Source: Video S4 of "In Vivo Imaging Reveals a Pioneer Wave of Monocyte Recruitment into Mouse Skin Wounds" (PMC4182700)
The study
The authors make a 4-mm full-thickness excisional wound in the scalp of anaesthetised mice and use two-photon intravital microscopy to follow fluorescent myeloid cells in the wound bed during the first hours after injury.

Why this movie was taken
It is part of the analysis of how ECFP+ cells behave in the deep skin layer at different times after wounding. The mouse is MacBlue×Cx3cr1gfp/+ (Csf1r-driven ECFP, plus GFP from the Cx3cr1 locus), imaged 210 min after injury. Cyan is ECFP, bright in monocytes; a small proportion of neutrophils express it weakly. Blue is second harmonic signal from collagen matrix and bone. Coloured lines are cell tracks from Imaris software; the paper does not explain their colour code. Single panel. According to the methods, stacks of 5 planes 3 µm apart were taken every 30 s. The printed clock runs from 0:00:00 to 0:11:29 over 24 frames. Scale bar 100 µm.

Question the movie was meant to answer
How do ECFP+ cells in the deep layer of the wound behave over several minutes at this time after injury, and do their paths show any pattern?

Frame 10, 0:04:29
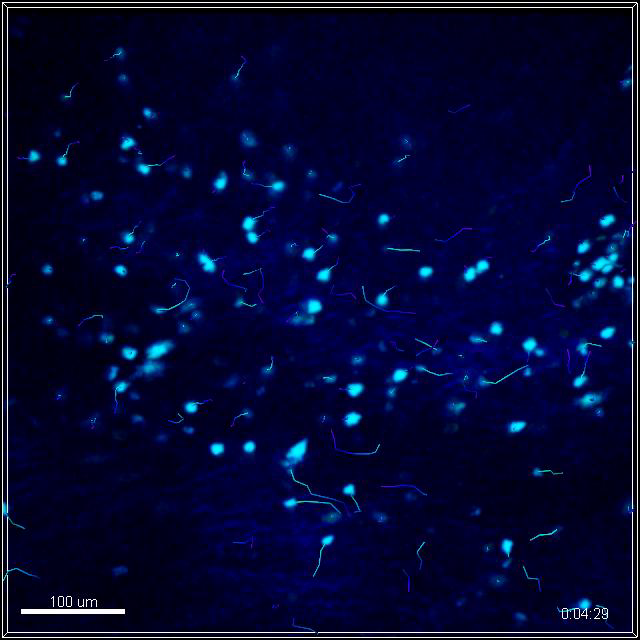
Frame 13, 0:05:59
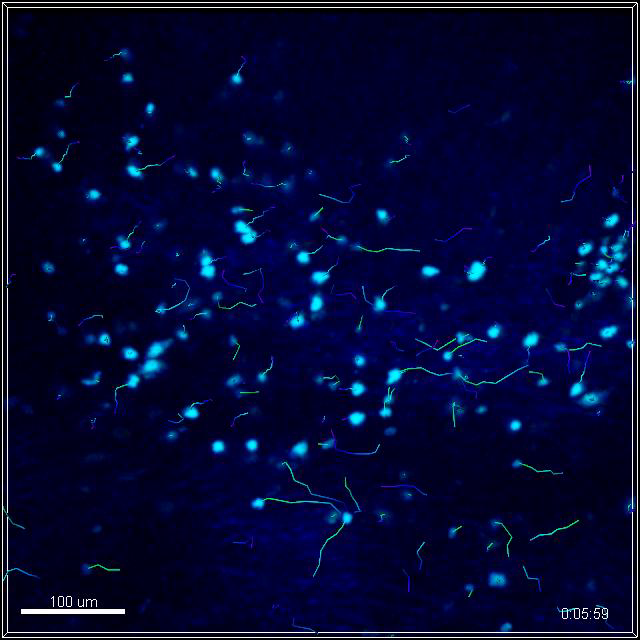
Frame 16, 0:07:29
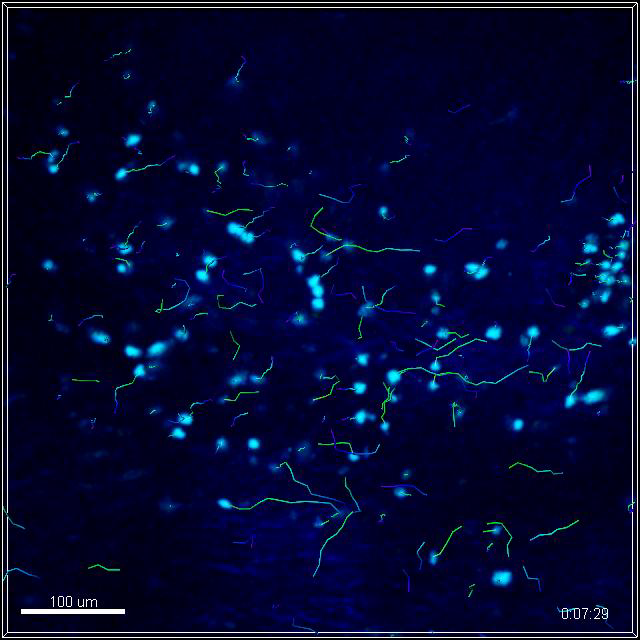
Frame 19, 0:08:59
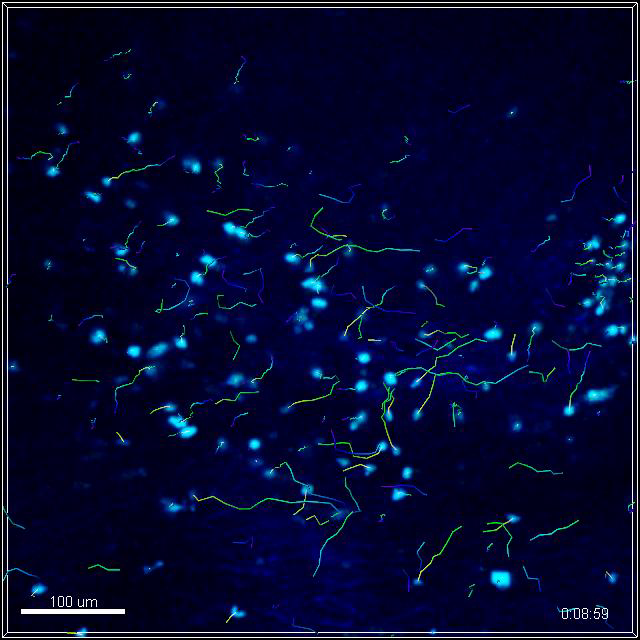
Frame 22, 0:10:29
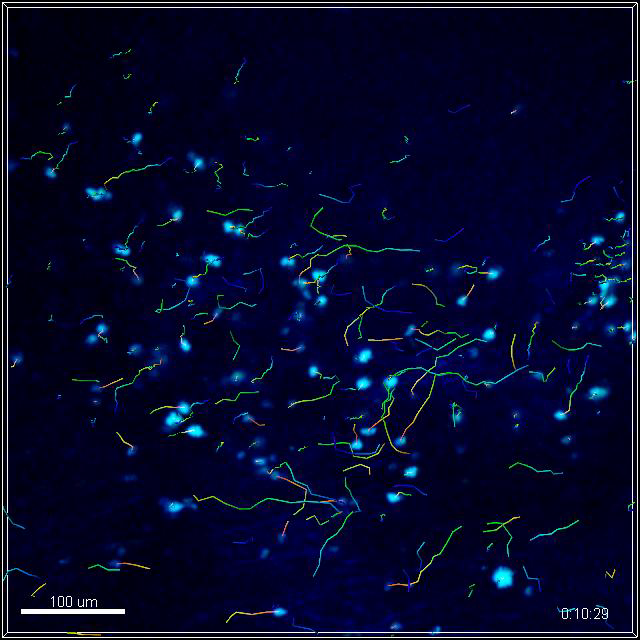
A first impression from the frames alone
Separate ECFP+ cells reuse the same short route minutes apart, bend it near one stationary cell, then part. Seen: one runner crawls along the collagen to the large stationary cell. A second retraces part of that course about two and a half minutes later, and a third uses the same turn-off. Beyond the large cell, small cells run in line across the fibres and then split. Neighbouring stationary cells barely shift, so tissue motion does not create the shared line. Inference: the cells may be using a low-resistance gap, the outside of an unlabelled vessel or nerve, or a trail left by the first cell. The later split and the turn-offs favour a permissive channel with individual steering over one cell following another. Reuse over the whole field was not clearly above chance, so this local case needs testing.

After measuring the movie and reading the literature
Wound cells sharing a route: chance not excluded
In one movie of a mouse scalp wound, one crawling immune cell retraces about 38 µm of another cell's path some 3.5 minutes later, and three tracked cells leave the same near-immobile cell along a common line, but shuffled tracks overlap this much often enough that chance crowding is a sufficient explanation.

The claim of a shared channel or trail fails the one test that could be run, and its decisive tests (3D tracks, vessel or nerve label, repeat movies) cannot be run here.

Monocytes entering a fresh scalp wound crawl through loose collagen. The first reader saw separate ECFP+ cells reuse one short route.

The core sighting holds for one pair. In raw frames one runner (B) approaches a large, slow cell (S) between frames 5 and 11; a second (A) takes the same stretch around frames 13-15 and then turns away. Re-tracked, A repeats 38 µm of B's path, on average 2.8 µm from it, 3.3-4.0 min later, not 2.5 min. Below S, three tracks go down across the fibres with 16-29 µm overlaps; two then separate. Drift is negligible.

Two parts fail. The third cell does not reuse the turn-off: it crosses B's line and runs 8-18 µm beside A, with no directed overlap. And S is not strictly still; it creeps roughly 25 px.

Is the sharing more than crowding gives? I shifted all 84 moving tracks by 12-45 px, keeping shape, speed and heading. Reuse over the field was 178 px against a null median of 123 (p=0.10 at 5 px; 0.23 and 0.30 at looser distances), and the best single pair was ordinary (p about 0.3). At the site reuse was 66 against 27 px, p=0.12 even before allowing for the site having been picked by eye; the best window anywhere gave p=0.29. Planted full-path followers were found in 8 of 8 runs, but short sharing was not planted. The count of longer pairs leaned towards an excess (p=0.02-0.105 at 5-7 px, 0.47 at 10 px). Weak local sharing is therefore neither shown nor excluded.

The collagen image shows no channel. In frames 1-5, before the cells pass, the shared stretch sits on the flank of a bright bundle rather than in a dark gap, the exit line has no clear contrast, and moving cells in general do not run in troughs (p=0.96). A vessel is not favoured, since the paper found the deep layer apparently avascular in another field. The movie is a 12-µm stack shown flat (Methods), and the merged blob at S does not settle depth.

The other three movies cannot test it. The source paper does not discuss shared routes in what I read. Pioneer and trailing neutrophils are described in an engineered channel (PMC12140350).

Commitment: a true local overlap in projection, most simply chance crossing of persistent tracks in a crowded field (about 65%). Cause untested; low interest unless it repeats.

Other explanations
1. Permissive gap in the matrix or along an unlabelled structure: about 20%. For: A and B agree within 2.8 µm (mean) over 38 µm at 3.5 min delay; three tracks descend one line below S and two then steer apart. Against: in SHG from frames 1-5, before passage, the shared stretch lies on the flank of a bright bundle, not in a centred trough (minimum 6-8 px to one side); the exit line shows no clear SHG contrast; movers in general show no trough (71 tracks, p=0.96). Fig. 4b finds the deep layer apparently devoid of vessels, in another field at 30 min. A nerve or non-fibrillar gap is untested.
2. Trail or cue left by an earlier cell, or cells attracted to S: about 10%. For: successive exits at S; B merges with S at f12 and a cell emerges on the far side at f14. Against: A leaves B's course at (435,374) and never reaches S. Delay alone cannot separate a trail from a channel.
3. Projection or tracking artefact: about 5% as the whole account, more likely a contribution. S's blob is 123 px at f10, 198 when B touches it, 156 when merged, 204 as a cell appears beyond; S alone plus B alone (35-65 px) would be about 158-195, so some projected overlap is possible but this does not settle depth. Identity through S is inferred. Tissue drift is excluded as the cause.
Cell identity is open: runners are dimmer on display than slow cells (median 100 vs 144; speed-brightness rho=-0.27) and move at median 13-20 µm/min (10 for one unrelated track), so ECFP-low neutrophils or out-of-focus monocytes are both possible.

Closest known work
Nearest opened: PMC12140350 (passages): in vitro confined neutrophils, pioneer cells deform an interface and trailing cells follow faster; same idea of a first cell easing the way, but a built microchannel, no wound. PMC4182700 (opened, source): same movie; random scouting, no path-reuse analysis. PMC12889812 (passages): zebrafish neutrophils choose paths pre-defined by epithelial architecture and dilate them; epithelium, and no two-cell reuse in collagen in the passages seen. PMC3581585 (passages): ear-dermis imaging; nothing on route reuse found. PMC7393769 (search result only): CD4 T cells use extracellular matrix as a scaffold in inflamed skin. From general knowledge, not checked: T cells guided by stromal networks, neutrophil trails followed by T cells. Left as new: only the unproved possibility of sequential route use in an early skin wound. Nine searches in all.

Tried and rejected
First shuffle script returned no output, rewritten. SHG profiles using all frames suggested a dark trough under the route, but those frames include masked cells and drawn tracks; with frames 1-5 only, it was not centred on the route. Heading against SHG orientation: mean |cos| 0.730, null 95th percentile 0.738, so not clearly aligned. Multi-cell hub at S: 3 tracks, no more than the null. Tissue drift: rejected. Depth from the merged blob area: inconclusive. Automatic tracks of A and B were mislinked at single crossings and joined by eye from raw frames.

